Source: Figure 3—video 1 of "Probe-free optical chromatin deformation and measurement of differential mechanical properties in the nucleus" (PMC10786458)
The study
The authors scan an infrared laser (1455 nm) rapidly along a line beside the nucleus of living cultured cells. This makes a steep local temperature gradient (about 2°C average rise inside the nucleus at the usual setting, chamber at 36°C). They use it to probe the mechanics of the nuclear interior.

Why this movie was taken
It examines a nuclear inversion model. A mouse NIH-3T3 fibroblast was transfected with Casz1, a zinc finger transcription factor, which in some cells gathers heterochromatin into one large central cluster, and with GFP-H2b, which labels chromatin (greyscale, brighter means denser chromatin). One nucleus is shown in a single panel by spinning disk confocal. The heating line lies along the bottom of the nucleus; stimulation lasts 5 s, with its onset not stated. Recorded at 8 frames per second and shown at 2× real time; the file may contain repeated frames (170 frames, about 85 distinct). No clock or scale bar is visible in the first and last frames.

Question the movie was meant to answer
What, if anything, happens to the position and shape of the central cluster, the surrounding chromatin and the nuclear outline before, during and after the stimulus?

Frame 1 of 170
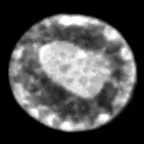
This fibroblast nucleus has been pushed toward an inverted architecture. In conventional nuclei, heterochromatin is tethered to the lamina and gathered around nucleoli, while looser, transcriptionally active euchromatin fills the interior; in rod photoreceptors of nocturnal mammals, heterochromatin instead collects at the centre. Casz1 has driven a similar gathering here: GFP-H2b marks one large, elongated central mass of dense chromatin, surrounded by a much sparser zone. The inversion is incomplete, because dense clumps still line the nuclear envelope. The cluster is also not uniform. Small pockets with less H2b perforate it, possibly trapped nucleoplasm, nuclear bodies or less compact chromatin, and its outline is smooth but not round, so it has not relaxed into a simple droplet shape.

The temperature gradient will act as a push from within, without anything touching the cell. If the cluster is weakly anchored, it could drift as a body through the sparse chromatin; if it is crosslinked to its surroundings or to the lamina, it should deform, drag neighbours along, or spring back afterwards. Its internal pockets and the peripheral clumps serve as natural landmarks for telling these apart.

For now the nuclear outline is smooth and rounded, with a broad chromatin-poor gap between the cluster and the envelope on the heated side. I take this as the reference state, though a single frame cannot show whether heating has begun.

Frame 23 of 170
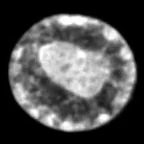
The nucleus holds its architecture over this stretch, roughly 1.4 s of real time if the file repeats each frame. The central heterochromatin cluster keeps its position, tilt and elongated outline, its largest H2b-poor pocket stays put, and the clumps along the envelope have not moved relative to it. The smaller pockets vary in contrast without a consistent direction, which is no more than frame-to-frame flicker and image processing would give, so I do not read it as chromatin remodelling.

Heating has therefore probably not begun, though a cluster held firmly enough to resist the gradient would look the same until a later response settles it. Either way, this gives a useful baseline: thermal agitation and ATP-driven activity do not visibly displace so large a chromatin mass over a second or so, so a later coordinated shift would stand out. The persistent non-round outline does not yet show that the cluster is solid, because a very viscous droplet would also barely relax in this time.

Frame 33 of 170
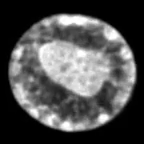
The gradient begins to push the central heterochromatin cluster at the very end of these roughly 0.6 s; until then the nucleus stays at rest. In the latest frame the cluster sits about 0.7 percent of the nuclear diameter farther from the heating line, some twenty times its resting jitter. The pole nearest the line, the largest H2b-poor pocket and the dense spot at the far edge all take part, so this looks like the start of a translation rather than an indentation of the heated face. The change rests on one time point, so its course is still unknown.

The dense clumps along the heated edge keep their places, which argues against the whole nucleus being carried along or a focus shift. Wispy chromatin just behind the cluster shifts with it by a similar amount, a first sign that the sparse chromatin takes part too, whether it is dragged along or pushed by the gradient itself. Nothing suggests that the dense chromatin is loosening or dissolving.

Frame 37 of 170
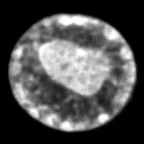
The central heterochromatin cluster is now moving steadily away from the heating line. Over about 0.25 s the pole nearest the line, the dense H2b spot near the opposite edge and the largest pocket all shift the same way by roughly one percent of the nuclear diameter. Because both faces and the internal landmarks move, the motion is mainly translation of a body rather than local indentation, though a compression below one percent could be present. Heating has therefore probably begun.

The clumps along the heated edge stay put, so the force acts inside the nucleus and the cluster is not rigidly locked to the periphery. A thermophoretic push on chromatin is a plausible cause; a flow of nucleoplasm could add to it. Simple thermal expansion of water by 2°C would probably be too small. The sparse chromatin responds as well: wisps just behind the cluster move with it by about the same amount, and those nearer the envelope by less. Such a graded displacement fits a connected chromatin network held at its rim, although the gradient may also push the sparse chromatin directly.

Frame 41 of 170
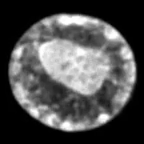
The central heterochromatin cluster keeps creeping away from the heating line, with a further shift of about half a percent of the nuclear diameter in about 0.25 s. The pole facing the line, the dense H2b spot near the far edge and the pockets between them advance by similar small amounts, mostly as a rigid translation. The end nearest the line is slightly ahead of the rest, which hints at a compression near one percent or a small tilt.

The slow advance suggests that viscous drag, elastic links or both limit the motion; it is too early to say which. A thin chromatin strand, visible since the resting state, still joins the cluster's far shoulder to a nearby peripheral clump and could be a tether. One small pocket near the far edge has lost contrast since motion began, while the largest is unchanged; part of the cluster may be leaving the focal plane, so internal remodelling is not established. Wisps just behind the cluster have now moved nearly as far as it has, and chromatin close to the heated envelope far less. The sparse chromatin therefore deforms between a mobile centre and a nearly fixed rim.

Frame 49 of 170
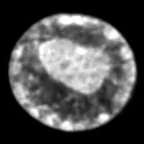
The central heterochromatin cluster is still travelling away from the heating line, by about 0.7 percent of the nuclear diameter in roughly 0.5 s. The pole facing the line, the largest pocket and the dense H2b spot near the far edge all advance, so the cluster moves largely as one cohesive body. It is not perfectly rigid: the heated end has gained on the far edge, as if the cluster were compressed by about one percent along the push, and it has tilted by about one degree. An out-of-plane tilt could mimic part of this.

The advance is gradual and does not reverse, as expected if a sustained push works against a viscous or viscoelastic surrounding. Drag alone and stretching elastic links still cannot be separated; a plateau or recoil would show that links store force.

The strand to the peripheral clump persists and shortens as the cluster approaches, which fits a slack connection or chromatin folding into the narrowing gap better than a taut tether. The sparse chromatin ahead has grown denser, as if it were being crowded, and wisps behind follow almost step for step. Dense clumps at the heated edge barely move, so the yielding lies mainly between the cluster and the rim.

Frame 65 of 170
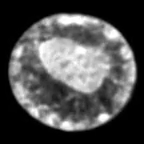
The central heterochromatin cluster is still creeping away from the heating line but is slowing: it advances by about 0.65 percent of the nuclear diameter in roughly 1 s, around half the earlier pace. About 2 s have passed since motion began, so the 5 s stimulus is probably still on. Deceleration under a steady push is what elastic or viscoelastic links would produce as they load up. Crowding of chromatin in the narrowing gap ahead, or drag rising as the envelope nears, would look similar, so recoil after heating remains the test.

The dense H2b spot near the far edge advances slightly less than the heated pole, and the cluster is now about 1.5 percent shorter along the push than at rest. This points to mild compression, with a slight tilt out of the plane as the alternative; the pocket pattern is preserved. Wispy chromatin just behind the cluster advances nearly as much as the cluster itself, and wisps nearer the rim by less. The envelope keeps its shape but has slid slightly the same way, by about 0.7 percent of the diameter since motion began. Motion is thus strongly shared through the chromatin around the cluster, or the gradient pushes that chromatin too.

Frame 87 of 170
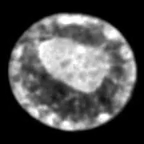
The central heterochromatin cluster is close to a standstill, having advanced only about half a percent of the nuclear diameter away from the heating line in roughly 1.4 s. This is slower than over the previous second. Motion began about 3.4 s ago, so the 5 s stimulus is probably still on, and the cluster seems to be nearing a balance between the thermal push and resistance. That favours elastic restraint, perhaps from chromatin links or the crowded chromatin ahead, over constant viscous drag alone. A very viscous surrounding that stiffens near the envelope remains possible.

The heated pole has now advanced about 4.5 percent of the diameter, against under 4 percent for the largest pocket and the dense H2b spot. The cluster is thus compressed by about 1.5 percent along the push and tilted by a little over one degree, while keeping its elongated shape and pocket pattern. It therefore yields, but far less than the sparse chromatin, which has thinned on the heated side and become denser ahead. The strand at the far shoulder persists across the narrowed gap. The nuclear outline stays rounded, though the whole nucleus has slid about 0.8 percent of its diameter in the same direction.

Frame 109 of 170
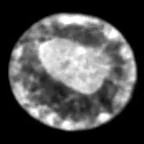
The central heterochromatin cluster first holds near its plateau, creeping only another 0.2 percent of the nuclear diameter over about 1 s, then springs back toward the heating line. In the last 0.3 s or so the heated pole, the largest pocket and the dense H2b spot all return by roughly one percent of the diameter. The return grows over three successive time points, so it is not jitter. The turn comes about 4.5 s after motion began, so it probably marks the end of the 5 s stimulus.

The step is about as fast as the first push and far faster than the late creep. A purely viscous surrounding would leave the cluster where it stopped, so this is the first sign of stored elastic energy, probably in strained chromatin links or compressed chromatin ahead. Contraction or backflow on cooling could contribute. Only about a quarter of the advance is recovered so far, so the viscous share remains unknown. The compression of the cluster starts to relax as well, while the heated-side clumps have not yet turned back, so the recoil arises inside the nucleus.

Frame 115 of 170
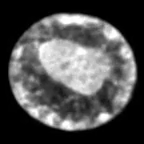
The surroundings keep drawing the central heterochromatin cluster back toward the heating line. Over roughly 0.4 s, the heated pole, the largest pocket and the dense H2b spot return by about another 0.75 percent of the nuclear diameter, while the clumps at the heated edge hardly move. The return continues at every time point, so heating has very probably ended and the surroundings are releasing stored elastic energy.

The cluster has recovered nearly half its advance within about 0.6 s of the turn, so it is not yet clear whether the rest is merely delayed by viscous drag or permanently lost. The pace is already easing, as expected when strained links unload against drag. Cooling backflow could still help. The cluster is losing its slight compression and tilt and keeps its pocket pattern. Wisps behind it travel back at nearly the same pace, so the sparse chromatin recoils with the cluster and most of the strain lies between that chromatin and the envelope.

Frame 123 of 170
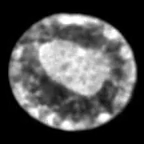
The surroundings are still drawing the central heterochromatin cluster back toward the heating line, but the recoil is slowing. Over roughly 0.5 s the cluster returns by about 0.7 percent of the nuclear diameter, at somewhat under three quarters of the preceding pace. The envelope moves back only slightly. A fast first return followed by slower creep mirrors the loading phase and fits viscoelastic surroundings, in which strained chromatin links relax against drag. Backflow during cooling could help early on, but at this scale the heat should dissipate quickly, so it probably explains little of the continuing creep.

The cluster has recovered about two thirds of its advance, so a lasting offset remains possible. Its compression has almost gone, although part of the tilt remains. The small pocket that faded during heating is regaining contrast as the cluster returns, which suggests that heating had shifted the cluster slightly relative to the focal plane, or changed that pocket reversibly, rather than remodelled the interior.

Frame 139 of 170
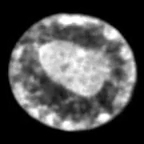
The surroundings are still drawing the central heterochromatin cluster back toward the heating line, but only slowly. Over about 1 s the heated pole, the largest pocket and the dense H2b spot return by a little over half a percent of the nuclear diameter, roughly half the preceding pace or less, while the envelope and its clumps move back by much less.

About 2 s after heating probably ended, a cooling backflow should have died away, so this creep is better explained by strained chromatin links relaxing against drag. Recovery is now about 80 percent. Part of the remaining offset is shared by the envelope, so the displacement still left within the nucleus is only about 0.35 percent of its diameter. The cluster has not clearly stopped.

Its slight compression has gone and its outline and pocket pattern persist, with no rounding, so it behaves as a comparatively stiff body that deforms reversibly in softer surroundings. An H2b-poor space beside the cluster, on the flank away from the recoil path, looks better defined, but a slight focus change could explain this.

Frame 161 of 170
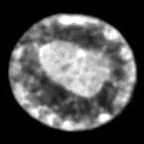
The recoil of the central heterochromatin cluster is fading. Over about 1.4 s the heated pole, the dense H2b spot and the largest pocket return by only about half a percent of the nuclear diameter or less, while the envelope and its clumps nearly hold. This slow tail fits strained chromatin links that have released most of their stored force and now relax against drag, mirroring the plateau during heating.

The cluster has recovered almost 90 percent of its advance about 3.5 s after heating probably ended. The small offset left, under half a percent of the diameter, is matched by the nuclear outline, which has not fully slid back either. Measured against the envelope, the cluster is therefore back at its starting place, and there is no sign that links broke or slipped.

The cluster keeps its non-round outline and main pocket pattern, so the response still looks like a comparatively stiff, cohesive body moving through softer viscoelastic surroundings. Several internal pockets look sharper in the latest frame, but differences of this size also arise between neighbouring time points and do not show remodelling.

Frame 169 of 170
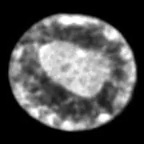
The central heterochromatin cluster has nearly come to rest. Over this last 0.5 s it returns by only about 0.1 percent of the nuclear diameter, while the envelope and its clumps hold. The pocket beside the dense spot fades and others sharpen, but such contrast changes also occurred before heating and do not establish remodelling.

About 4 s after heating probably ended, the cluster has recovered about 90 percent of its advance. What remains equals the slight shift of the whole nucleus, so its place within the nucleus is restored to within measurement error. Stored elastic force therefore returned essentially all of the internal displacement, and the dissipative part only delayed it.

Across the movie, the cluster moved away from the warm side, slowed, then recoiled fully relative to the envelope. Sparse chromatin moved with it, less so toward the rim, and the cluster itself was compressed only slightly and reversibly. This supports a cohesive, comparatively stiff body held in a softer, connected viscoelastic network, though it does not show whether the cluster is a solid or a very viscous fluid.

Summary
Casz1 has gathered much of this nucleus's heterochromatin into one large mass within sparser chromatin, leaving other dense clumps along the envelope. The nucleus was at rest for about 2 s. The cluster then moved away from the heating line, reaching half its final shift in about 0.5 s and then slowing to a near plateau, displaced about 4 percent of the nuclear diameter (4.5 percent at the heated pole). At about 6.5 s it reversed, recovered half in roughly 0.7 s, and had nearly stopped by 10.6 s. Onset and reversal lie about 4.5 s apart, close to the nominal 5 s stimulus.

A thermophoretic push is plausible, though the movie cannot separate it from flow. The slowing and recoil imply surroundings that store elastic energy and also dissipate some. Recovery is about 90 percent, and the rest equals a residual shift of the whole nuclear outline, so recovery within the nucleus is complete within measurement error. An unstimulated nucleus from the same study shows only slow drift, with no abrupt push or recoil.

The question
The movie answers clearly for position and outline, and well for the rest. Before heating (frames 1 to 31) the cluster is still. During heating (about frames 33 to 103, timing inferred) it moves away from the warm side, and afterwards (105 to 169) it recoils. It stays elongated with the same main pockets, but is shortened by about 1.5 percent along the push and tilted by about 1.3 degrees; the compression vanishes after heating and most of the tilt does too. Surrounding chromatin takes part strongly: wisps just behind the cluster move about 80 percent as far, and the shift falls off toward the rim, where clumps move about 0.5 to 1.2 percent of the diameter. Sparse chromatin thins on the heated side and becomes denser ahead of the cluster, then largely recovers. The envelope stays rounded, but the whole nucleus slides about 0.8 to 0.9 percent of its diameter away from the line and returns about halfway.

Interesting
1. The cluster is mildly and reversibly compressed, far less than the chromatin around it is strained. One small pocket also loses about a third of its contrast while heated and regains it, so some out-of-plane tilt is possible. Confidence is moderate; tracking pockets in 3D under stronger gradients would separate the two.

2. The graded displacement, largest at the cluster and small at the envelope, suggests a connected chromatin network anchored at its rim, although the gradient may also push sparse chromatin directly. Confidence is high for the motion and low for the link. Work elsewhere finds that tethering of peripheral heterochromatin is needed for chromatin-based nuclear mechanical response (PMC12359041). Displacement mapping before and after lamin A/C or lamin B receptor depletion, or mild chromatin digestion, would test this.

3. The main H2b-poor pockets keep their arrangement throughout, so they are embedded in the cluster and its interior does not visibly flow over about 10 s. Confidence is high for the largest pocket. They may hold nuclear bodies, RNA or loose chromatin; co-labelling could identify their contents, and photobleaching H2b and HP1 could compare scaffold and protein mobility.

